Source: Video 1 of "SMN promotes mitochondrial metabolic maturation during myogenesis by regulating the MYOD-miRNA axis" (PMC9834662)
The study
The authors ask what the protein SMN, which is deficient in spinal muscular atrophy (SMA), does in skeletal muscle differentiation. They use cell lines, human iPSC-derived myogenic cells and muscle stem cells from neonatal mice, either wild type or the Δ7-SMA model, with or without added microRNAs miR-1 and miR-206.

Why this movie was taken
It is the wild-type reference for a comparison of myotube motion between genotypes and treatments. Muscle stem cells from the tibialis anterior of neonatal wild-type mice (Smn+/+; SMN2+/+; SMNΔ7+/+) were cultured on Matrigel and switched to 2% horse serum for about 3 days to form myotubes. Cells were filmed with a Sony SI8000 cell motion imaging system under continuous square-wave electric stimulation (25 V). Single greyscale panel, apparently transmitted light, with no fluorescent marker; this is the raw capture, without the motion-analysis overlay. No clock, scale bar or stimulus mark is visible in the frames supplied; frame interval and scale are not stated.

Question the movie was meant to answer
What movement, if any, do wild-type myotubes show under electrical stimulation, where in the field, and with what timing?

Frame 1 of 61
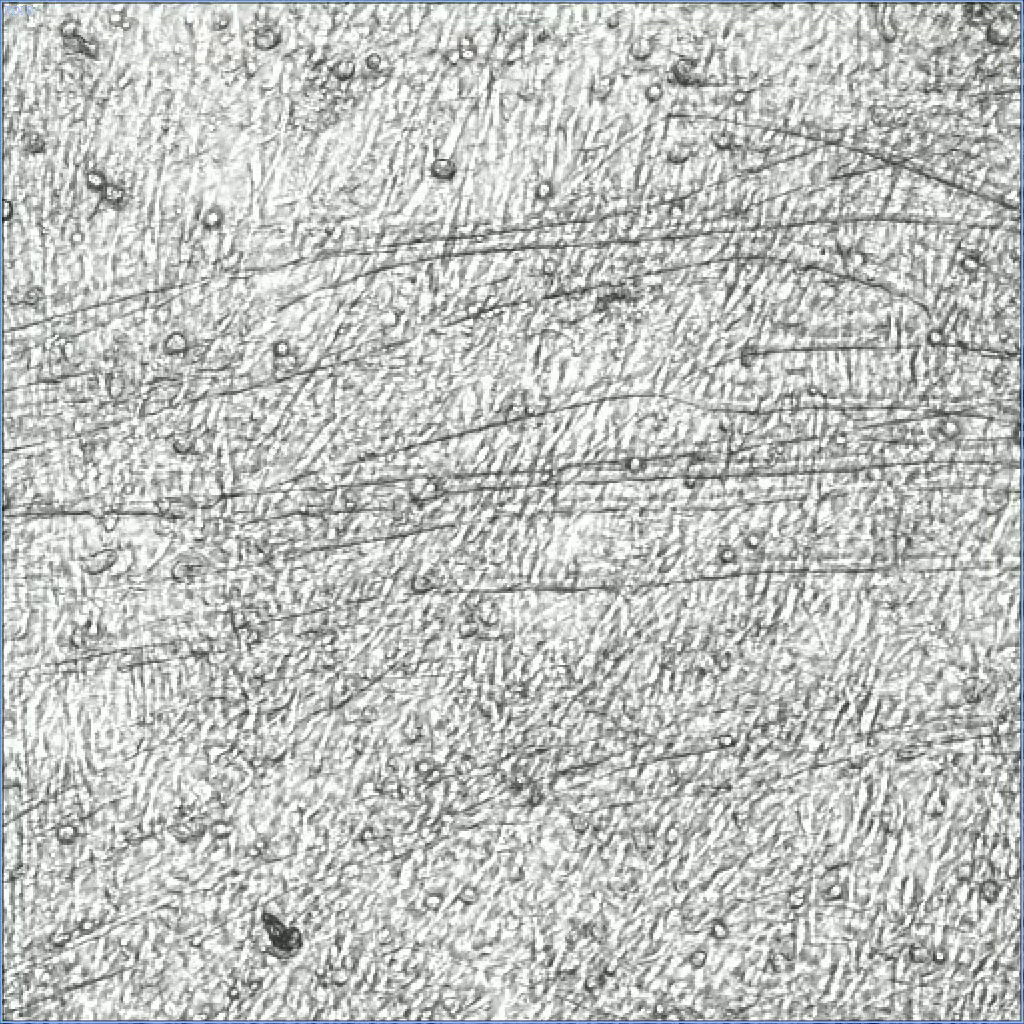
Muscle stem cells in this culture have fused into myotubes, long multinucleate cells that are the precursors of muscle fibres. Their edges run as nearly parallel lines across much of the field, some bundled and some crossing, so the fused cells share a common axis. Between them lies a dense, finely textured layer running at a steep angle to the myotubes, probably unfused myoblasts and other mononucleate cells on the Matrigel, though the contrast cannot identify them. The scattered round bodies are probably loosely attached or dying cells.

In differentiated muscle generally, a field pulse depolarises the membrane, the voltage sensor Cav1.1 opens RyR1 on the sarcoplasmic reticulum, and the released calcium frees actin for myosin. SERCA then pumps calcium back and the cell relaxes. Visible shortening therefore tests the whole chain, from excitable membrane to assembled sarcomeres, and passive neighbours may be dragged along. This wild-type culture sets the reference for asking whether SMN loss weakens that output and whether miR-1 and miR-206 alter it.

The myotubes look extended and intact, mostly straight or gently curved. One frame cannot show whether they are at rest or mid-contraction, and neither striations nor nuclei are resolved, so sarcomere maturity remains open.

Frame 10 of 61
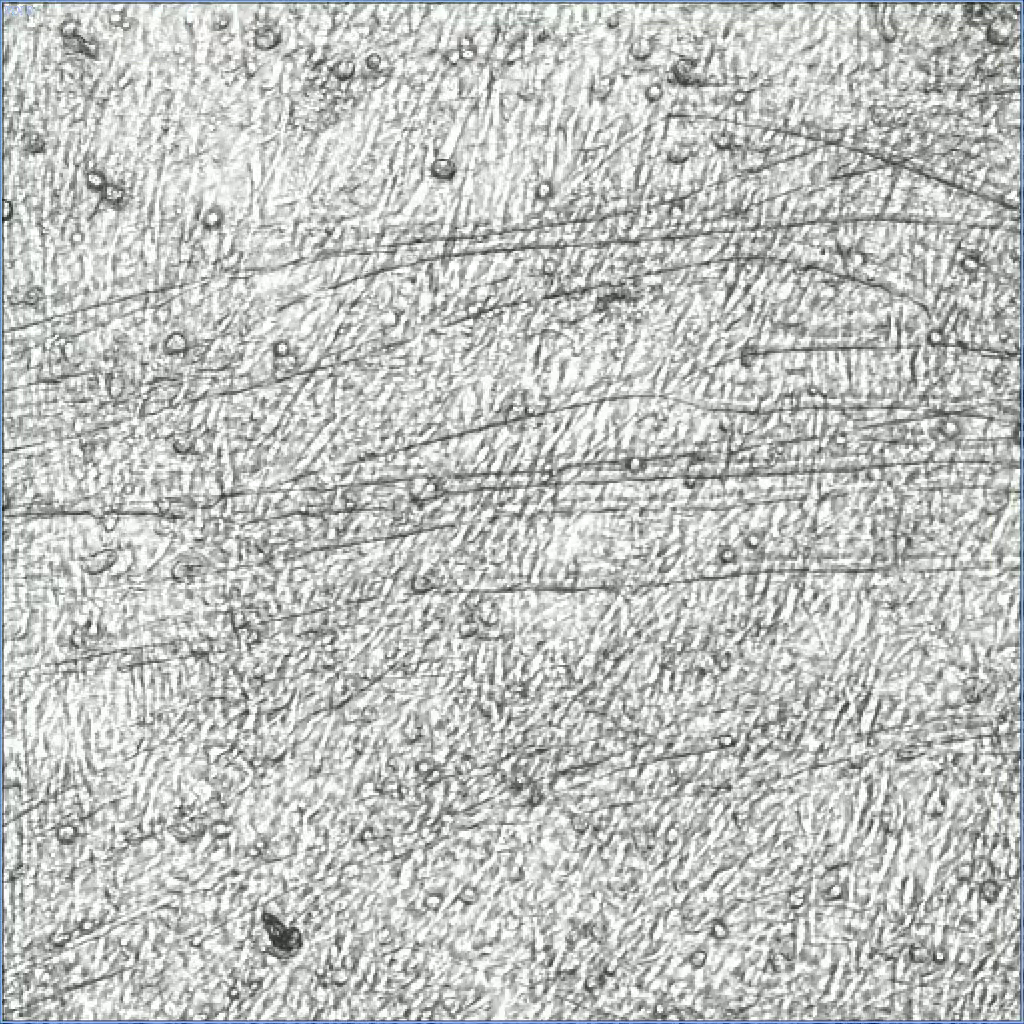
The myotubes hold their length and position over these frames. None visibly shortens or recoils, and the round cells beside them and the layer between are not tugged, so no contraction large enough to see has occurred here. The bundled and crossing myotubes stay equally still, which fits cells resting between pulses. A sustained contraction already in place by the first frame would also look static, though that is less likely because the myotubes look neither bunched nor strained against their neighbours.

This stillness does not show that the cells are unresponsive. Without a stimulus mark or frame interval, I cannot tell whether a pulse fell within this stretch. If one did, the myotubes may have failed to fire, released too little calcium, or had sarcomeres too immature to move against the Matrigel. Twitches smaller than the image detail would also be missed. For now, the stretch gives a stable baseline for judging later movement.

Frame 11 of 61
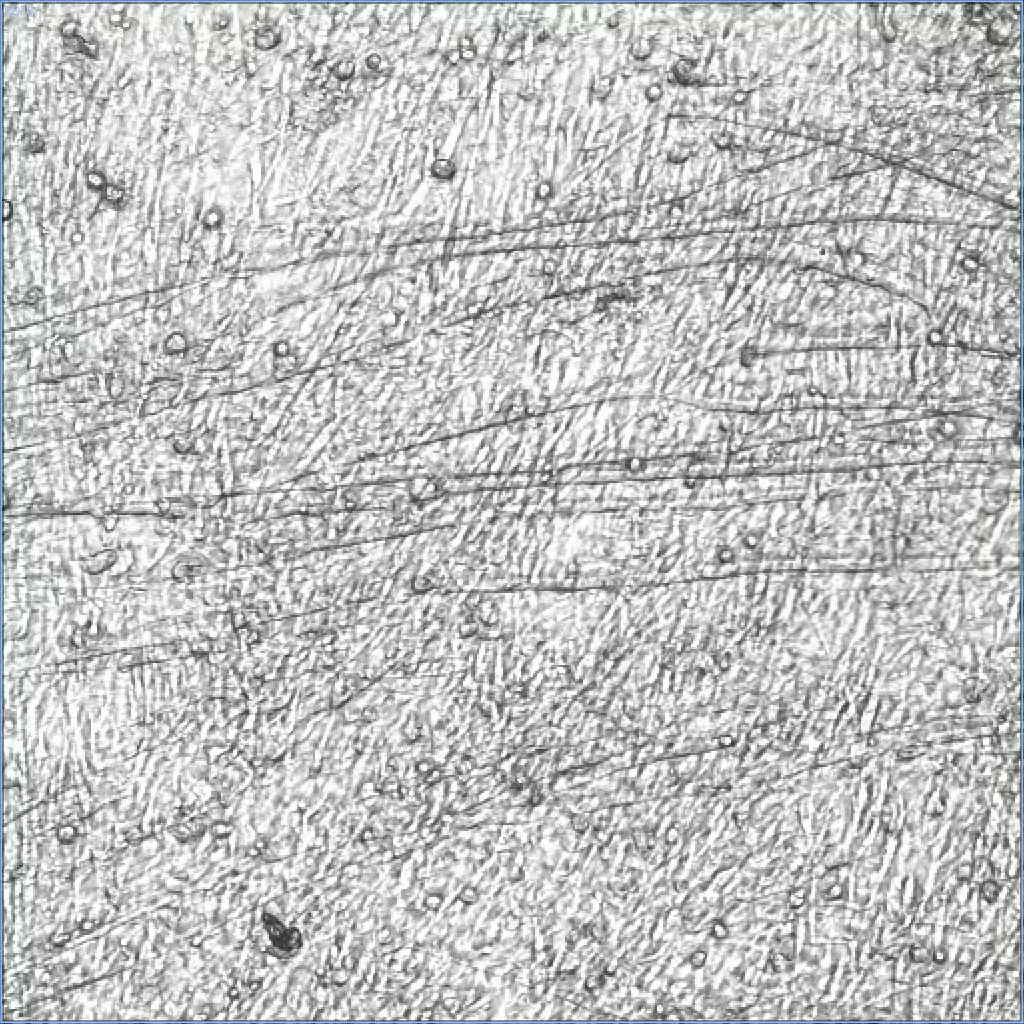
The myotubes contract, and several move together in a single frame step. Round cells at the end of the central bundle, where it leaves the field, are pulled inward along the myotube axis, together with those beside the next myotube below and the layer around them. At the opposite end the bundle moves slightly inward too, so its two ends converge, as shortening requires. The upper pair starts to flatten its bow, shifting sideways toward the straight line between its ends, and the arched myotube and the short one below it do the same. A bowed cell does this when it is pulled taut.

The cell layer in the lower culture keeps its place, so the stage did not move. Opposite movements at the two ends of one bundle also rule out drift. The round cells and textured layer are probably passive, dragged by myotubes whose myosin has engaged actin after calcium release. The near-simultaneous start in separate myotubes fits a shared trigger such as a field pulse, although no stimulus mark shows one. A spontaneous twitch spreading through mechanical coupling remains possible until the movement repeats.

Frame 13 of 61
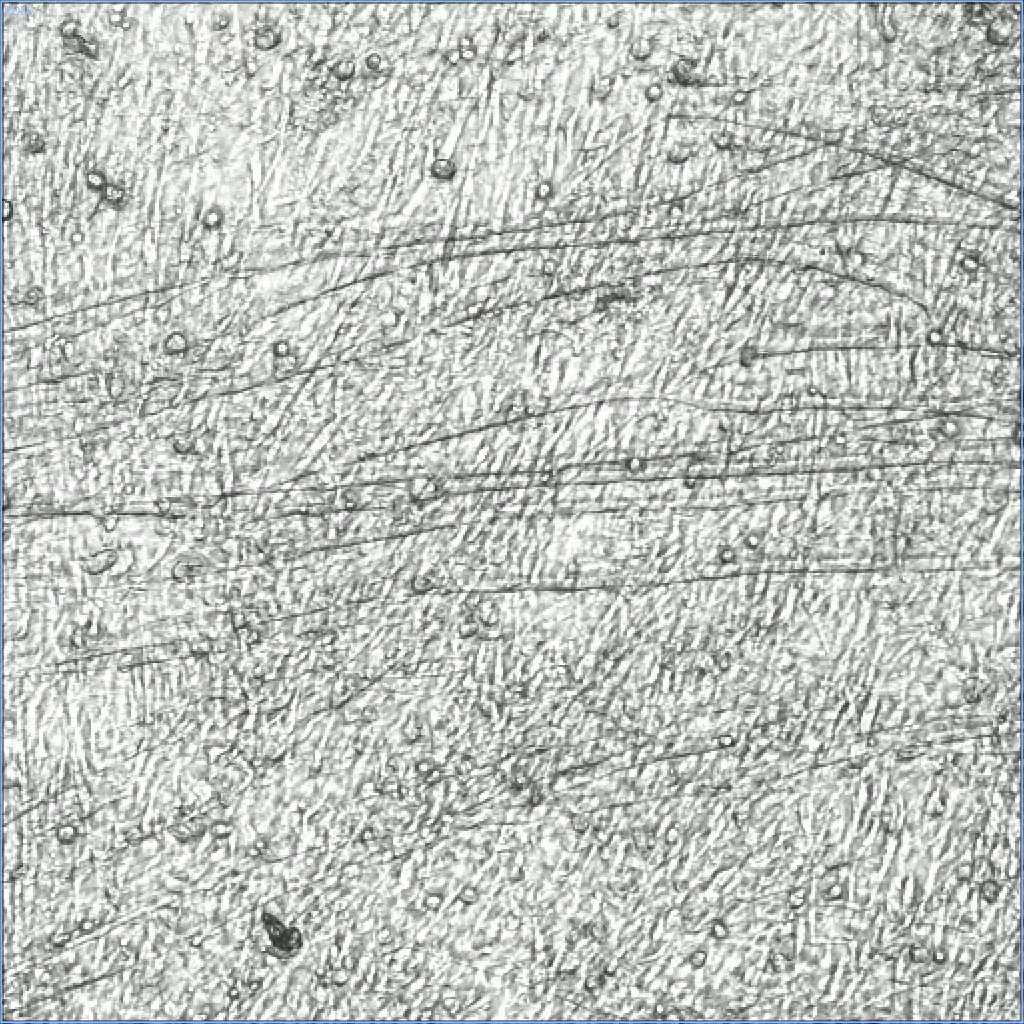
The contraction deepens over these two steps. The upper pair flattens its bow further, to a sideways shift about as wide as its own dark edge, and the arched myotube and the short one below it are also held displaced toward the straight line between their ends. The far end of the bundle goes on moving inward. Sarcomeres in these cells are therefore probably still pulling.

The round cells at the bundle end that moved first, with the two beside the next myotube below, slip back outward but stop short of where they started. This is partial recoil at one end while other myotubes stay taut. Probably the force is being shared out: cells coupled in series through the layer and Matrigel settle once the others reach full tension, or that end relaxes earlier. Compression may exaggerate how large the first inward jump and this return look.

A whole contraction that keeps separate myotubes shortened for several steps suits an ordinary slow twitch of immature muscle better than a loose cell bouncing. Its return to the starting length has yet to be seen.

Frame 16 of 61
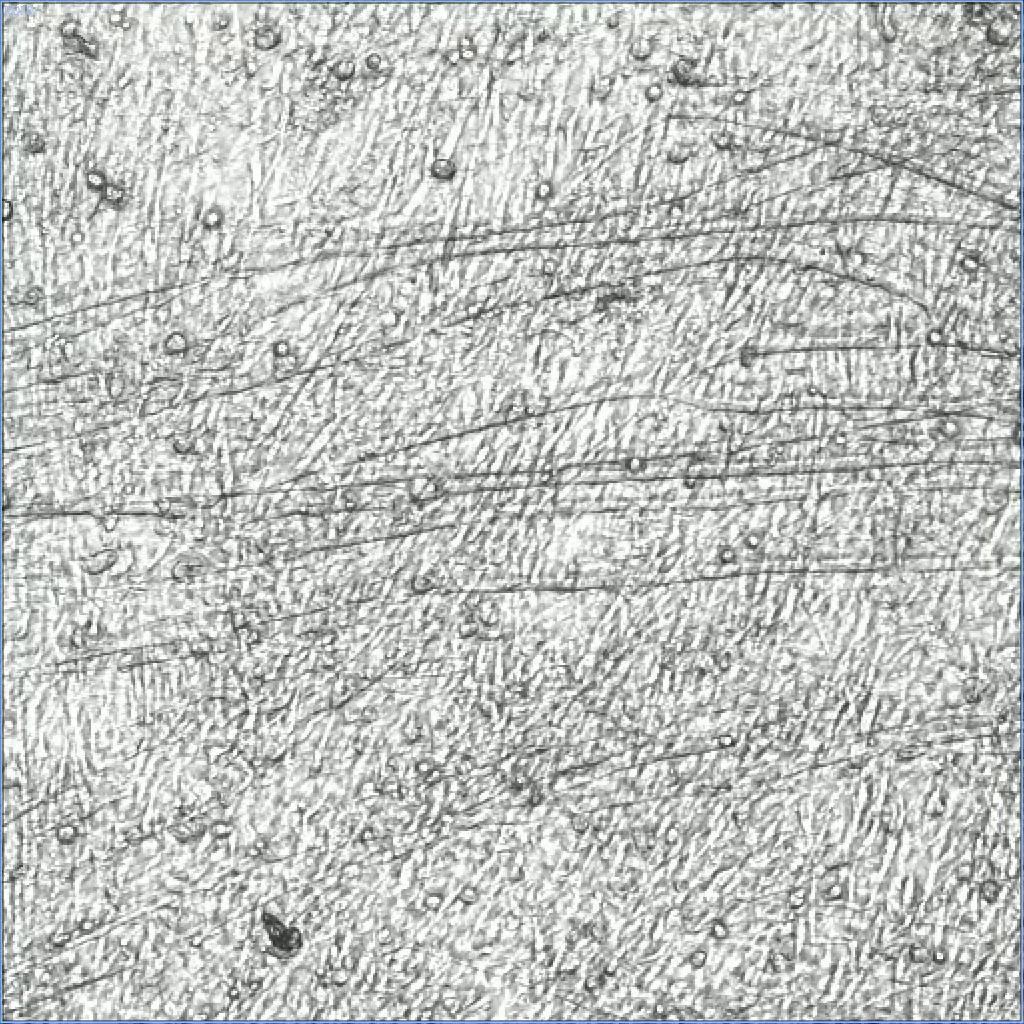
The myotubes begin to relax, and not all at once. The arched myotube above the bundle and the short one below the upper pair ease back first, step by step, while the upper pair stays fully flattened until the last step and only then starts to bow again. Both bundle ends are still slightly drawn in and begin to slide outward.

Relaxation needs SERCA to return calcium to the sarcoplasmic reticulum, thin filaments to switch off and myosin to detach; the stretched Matrigel and neighbours then pull the cells back to length. The staggered return probably means that these cells differ in calcium clearance, myosin type or load. Embryonic myosin, expected in young myotubes, activates and relaxes more slowly than adult forms (PMC10427763), but nothing here reports which is present. Compression tends to hold small movements still between updates, so the exact lag between cells is uncertain.

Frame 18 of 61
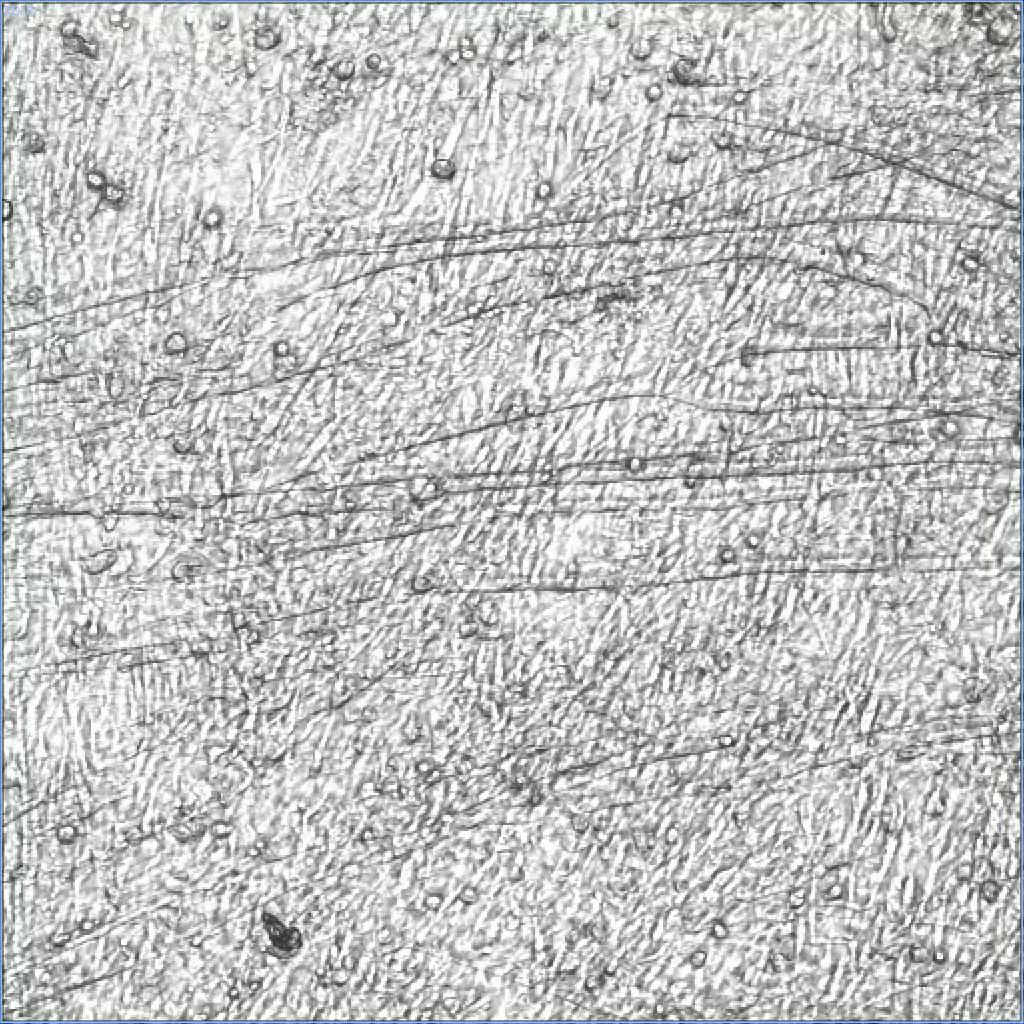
The myotubes finish relaxing. The upper pair regains nearly all of its bow, the arched and short myotubes are back in place, and both bundle ends return outward to where they lay before the contraction. The round cells come back with them, which identifies the whole movement as a reversible contraction rather than cell drift or detachment.

From onset to near-complete return takes about seven frame steps. Shortening took one to three of these, and the later steps were recoil, so these cells relax more slowly than they shorten. This asymmetry is usual in muscle, where calcium release is abrupt and its pumping back is slower, and the passive stretch of the surroundings adds a gradual return. Because length is recovered fully, the contraction left no visible residual tension. One event cannot yet show a stimulus rhythm.

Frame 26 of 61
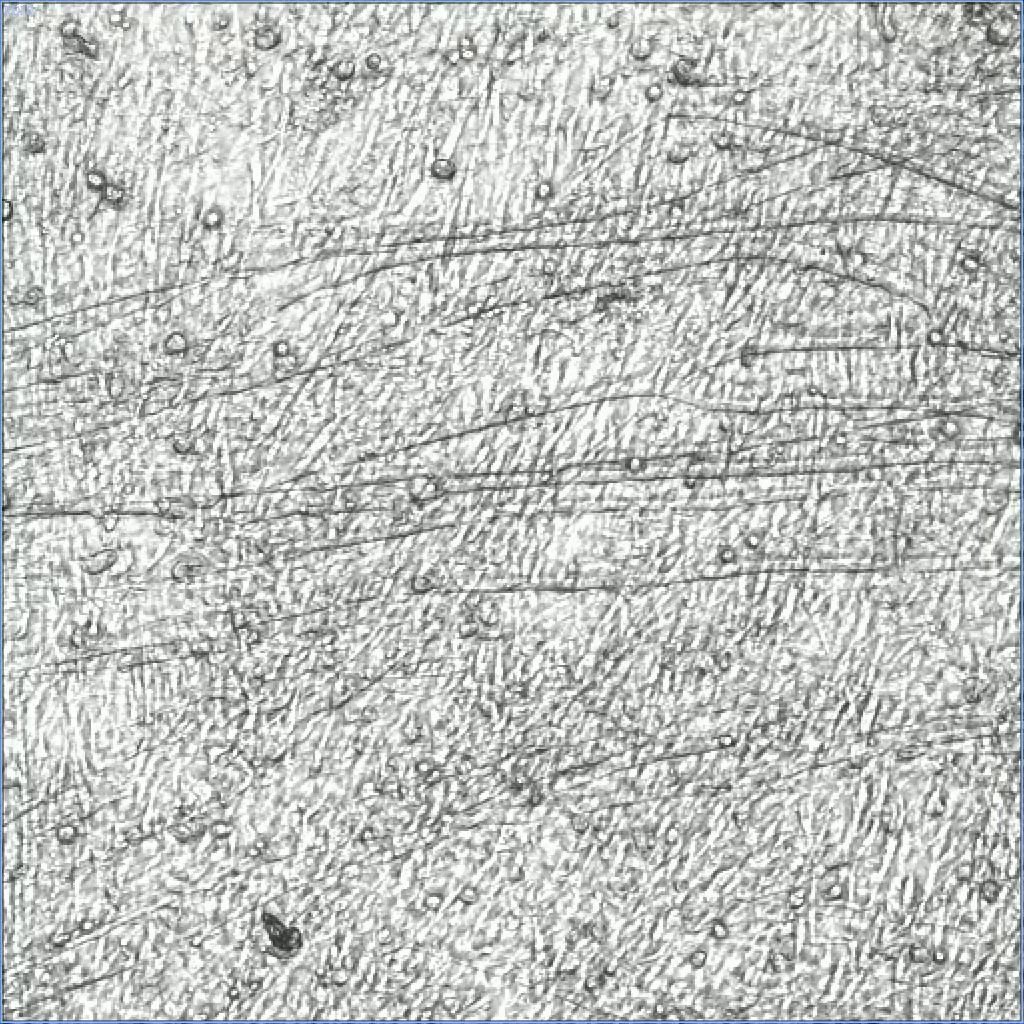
The myotubes stay relaxed through eight more frame steps. The round cells at both bundle ends hold their places, and the arched and short myotubes keep their curvature. Only the upper pair still changes, drifting back by a last small fraction of its earlier shift, which fits slow viscoelastic recovery of the cells and Matrigel after the contraction; compression settling could give the same trace.

The stillness means that crossbridge force is low enough not to deform the layer, so calcium has probably stayed near its resting level. It also shows that the cells are not fused into tetanus: they return to length and wait. About fifteen steps have passed since the first contraction began, so any pulses driving these cells either come at least that far apart or include some that failed.

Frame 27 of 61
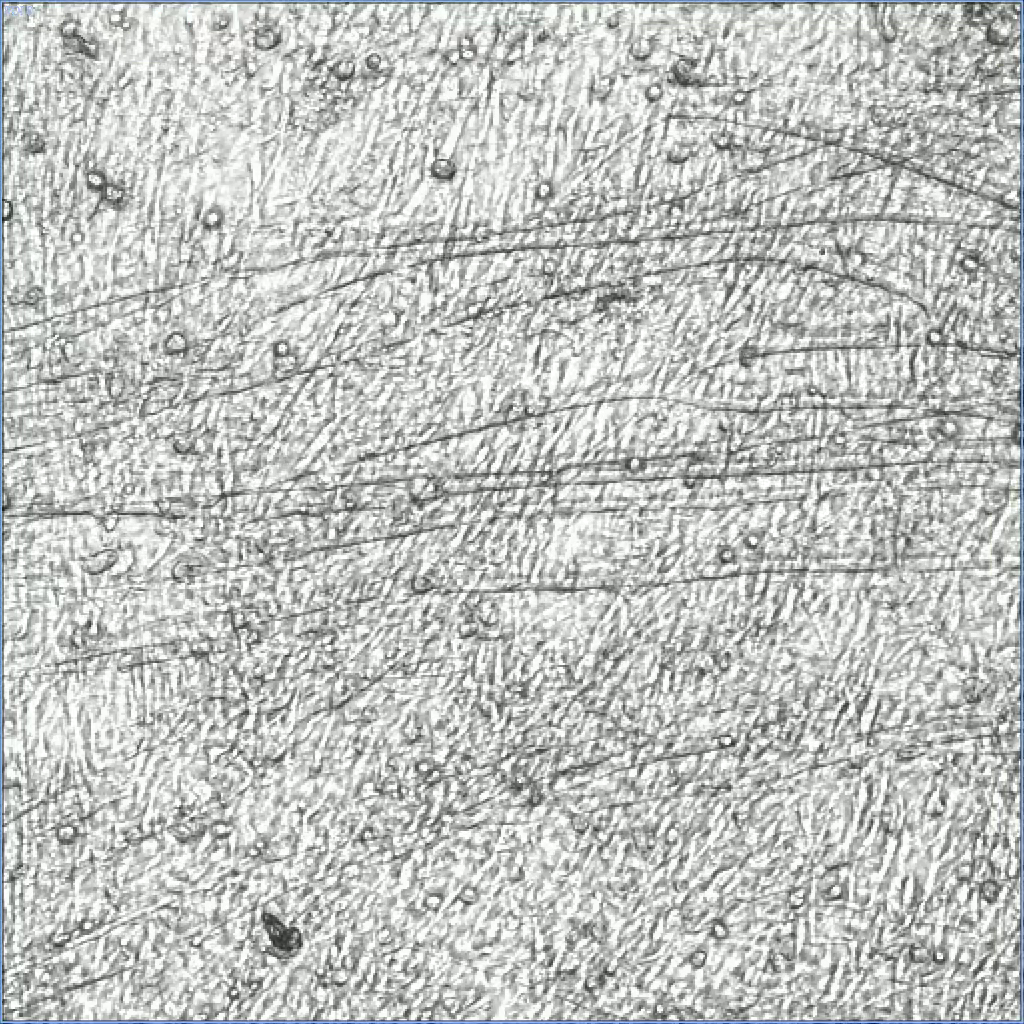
The myotubes contract a second time, about sixteen frame steps after the first onset, and the same cells move in the same directions. The upper pair flattens its bow, the arched and short myotubes are pulled straighter, and the round cells at the two ends of the central bundle move toward each other. The inner end of the short myotube is drawn toward the middle of the culture. The movement covers roughly a third of the field, densest where the bundle leaves it, while the layer in the lower culture stays put.

Repetition with the same pattern makes contraction the only reasonable reading. The sudden crispness of the myotube edges comes with this displacement, so it is not merely an image refresh. In stimulated C2C12 myotubes, contractions and calcium transients both follow the pulses (PMC3534077), and the simultaneous start in separate cells here fits such pacing. Calcium and the pulses are not visible in this movie, and myotubes can also contract spontaneously, so pacing is still an inference from two events.

